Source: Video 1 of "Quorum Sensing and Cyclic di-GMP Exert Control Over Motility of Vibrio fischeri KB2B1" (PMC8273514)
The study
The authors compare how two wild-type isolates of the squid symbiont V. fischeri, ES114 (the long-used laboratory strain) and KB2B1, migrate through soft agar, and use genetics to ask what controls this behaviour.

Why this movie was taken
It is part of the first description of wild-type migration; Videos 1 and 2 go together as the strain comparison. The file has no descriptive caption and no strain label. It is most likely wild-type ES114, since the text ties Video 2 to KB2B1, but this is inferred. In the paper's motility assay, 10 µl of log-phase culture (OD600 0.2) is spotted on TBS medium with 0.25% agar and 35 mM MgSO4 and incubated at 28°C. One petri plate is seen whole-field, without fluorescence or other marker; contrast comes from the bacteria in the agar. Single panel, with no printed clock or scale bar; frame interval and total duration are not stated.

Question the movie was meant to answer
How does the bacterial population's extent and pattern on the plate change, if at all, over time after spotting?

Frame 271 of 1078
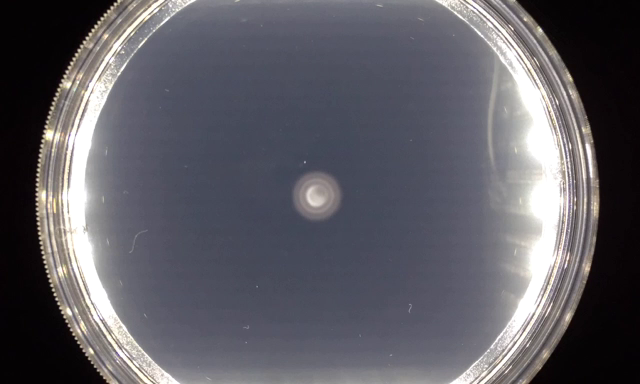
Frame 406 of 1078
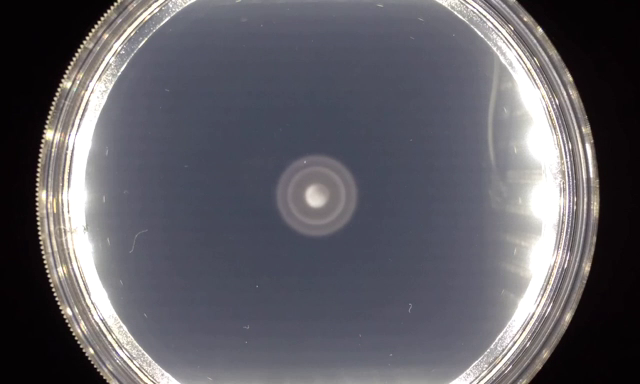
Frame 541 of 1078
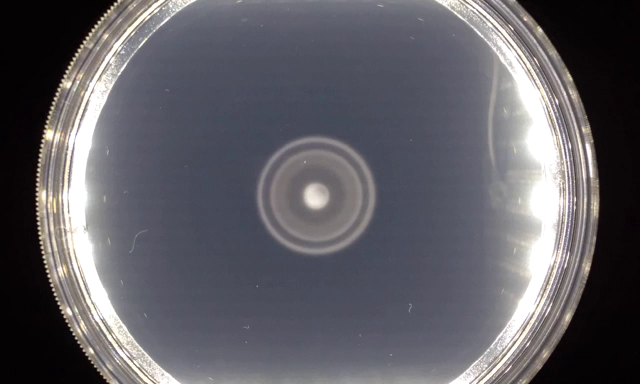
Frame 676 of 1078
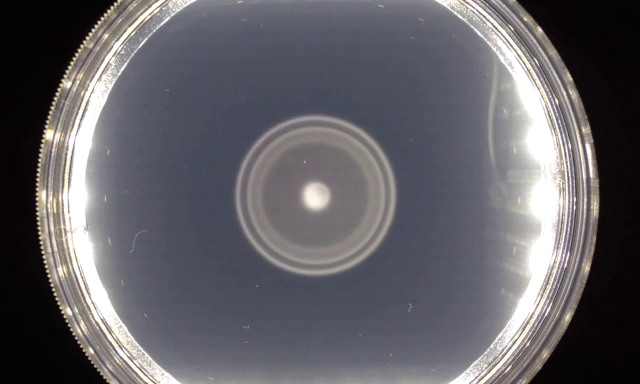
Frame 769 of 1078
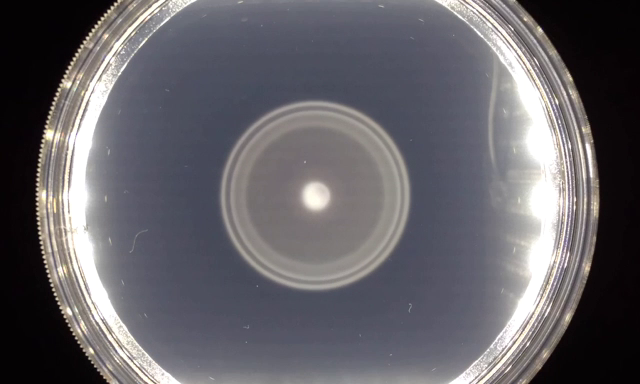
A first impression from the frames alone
The migrating front seems to switch between two modes: a broad, slower halo becomes a sharp, faster band. Seen: once the halo escapes (about frame 185), the outer diameter grows almost linearly with a broad, even halo, with little sign of earlier acceleration. Between about frames 462 and 524 the halo condenses into a narrow rim, the zone behind it clears, and growth rises from about 4 to about 5 mm of diameter per 100 frames (assuming a 90 mm plate). Two near-constant speeds with a short transition look more like a change of regime than gradual maturation. Known: chemotactic bands self-organise when cells deplete an attractant and steepen its gradient. Inference: leaders may have exhausted one cue and begun following another, reached a density where consumption steepens the gradient, or changed physiologically (flagellation or oxygen use). The background gives no reason for this timing.

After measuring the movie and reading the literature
Fuzzy bacterial front sharpens and smoothly speeds up
On one plate of squid-symbiont bacteria, the fuzzy spreading edge turned into a crisp ring while the spread sped up by about a third, but the speed rose smoothly in every direction rather than jumping from one steady value to another.

First the limits: there is one ES114 movie, so replication, inoculum dependence and every cause are untested; twelve sectors of one plate are not replicates.

The spreading edge of this V. fischeri population does change character. Until about frame 420 the outermost zone is an even, pale disc. Then the leaders brighten while the zone behind them loses turbidity, leaving a separate ring. Contrast rises from 8 grey levels at frame 441 to 33 at frame 521, in 12 of 12 sectors and all three colours. The dish was still and exposure steps come later. The outer flank sharpened only modestly, so 'condensing' is mostly clearing behind the front.

Speed also rises, from 11.7 to 15.9 px of radius per 100 frames. It does not jump: a smooth rise beats an abrupt two-speed model in 24 of 24 sector fits, and synthetic 62-frame transitions would have been recognised. Yet the first reader was right that acceleration is concentrated near the sharpening: an abrupt change beats uniform acceleration in 21 of 24 fits. The width of the rise, about 120 to 350 frames, depends on how the edge is defined. Which starts first is unresolved: half-rise of speed is later than that of contrast in 10 of 12 sectors by one edge and 12 of 12 by the other, overturning my first impression. Speed does finish later in 12 of 12 by both. So sharpening and acceleration go together on this plate, as a gradual transition; 'two constant speeds with a short switch' is not supported.

The likeliest explanation is maturation of a self-made chemotactic band: a dilute inoculum grows until consumption steepens an attractant gradient, then a pulse forms and nears constant speed. The nearest paper, PMC9119553, models this for E. coli. This is inference; no attractant or cell behaviour is visible. A second ring doubling its speed meanwhile leaves room for another cue; warming or curvature may add.

KB2B1, another strain, decelerates without such a band. The supplement supports Video 1 being ES114, 8 h near 24 C. The paper's ES114 curves are slow then nearly straight, and 5 of 5 ES114 stills show a crisp outer ring. It reports litR rings that are fuzzy but similarly fast, so crispness and speed may be separately controlled, a modest lead. It does not describe the timing of sharpening in the passages read. Overall: real, mostly ordinary.

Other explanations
1. Abrupt switch between two constant speeds. For: acceleration concentrated near f450-510; abrupt beats quadratic in 21 of 24 fits. Against: loses to a smooth rise in 24 of 24, though at times by only 1.2-fold; speed completes ~40 frames after contrast. ~10%.
2. Cue change (one attractant exhausted, another followed). For: several rings; ring 2 doubles its speed in the same period. Against: nothing identifies a cue; the outer ring is already the leading front. ~10%, could coexist.
3. Quorum/LitR or other physiological change. For: ES114 litR is fuzzy; LitR controls chemoreceptors and motility genes. Against: litR loss hardly alters speed; no timing evidence; the paper did not test when LitR acts. ~7-10% as main cause of sharpening.
4. Ring curvature. dR/dt=c-D/R leaves rms 0.171 against 0.072 for the ramp (8-grey) and predicts continued rise where speed plateaus. May contribute.
5. Warming of a room-temperature plate on an LED panel. Could add gradual acceleration; does not by itself predict trough clearing. Not excluded.
6. Camera, threshold or exposure artefact. Rejected for the effect itself, but edge definition does alter width and lead/lag. Movie retiming is unlikely: front and ring 2 change by different factors (1.3x, 2x).

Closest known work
NEAREST: PMC9119553 (opened in parts). Same: early hindered/diffuse spread, then a chemotactic pulse approaching constant speed; dilute inoculum grows before depleting nutrient. Differs: E. coli simulations, confinement is the focus, no multiple rings. Left as new: only the measured time course in V. fischeri on one plate.
PMC13674483 (opened): E. coli front forms after ~2 h by consuming attractant, then constant speed while brightening. Differs: dense inoculum, capillary, no gradual acceleration in the passages read.
PMC8536744 (opened): inoculum size changes timing and amplitude of E. coli bands; no front track.
PMC7468203 (opened): V. fischeri LitR represses motility/chemotaxis genes; endpoint zone sizes only.
PMC3948606 (opened): V. fischeri soft-agar screen; only cites DeLoney-Marino 2003 on serine/nucleosides in the text retrieved (not opened). PMC3867774 unavailable.
PMC8273514: source paper, see above.

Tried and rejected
One-speed, abrupt two-speed, quadratic/cubic, exponential-relaxation and curvature models fit worse than a ramp or logistic for the 8-grey contour. My first lead/lag claim (speed ~95 frames ahead) used unequal smoothing and one contour; it failed the equal-smoothing, two-edge, 12-sector test and is withdrawn, as is the claim that the speed change is about twice as long as the sharpening. The half-height contour is unreliable near f281-331. The exponential edge-length fit was discarded: drifts with glow and exposure. The first per-sector contrast midpoint was dominated by the inoculum spot; redone. The first lead/lag script crashed after its table; rerun. The ~6 px leftward centroid shift is faster spread on the left (16.6-16.8 v 15.5 px/100 frames), not camera motion. KB2B1 late outgrowths were not used as the control.

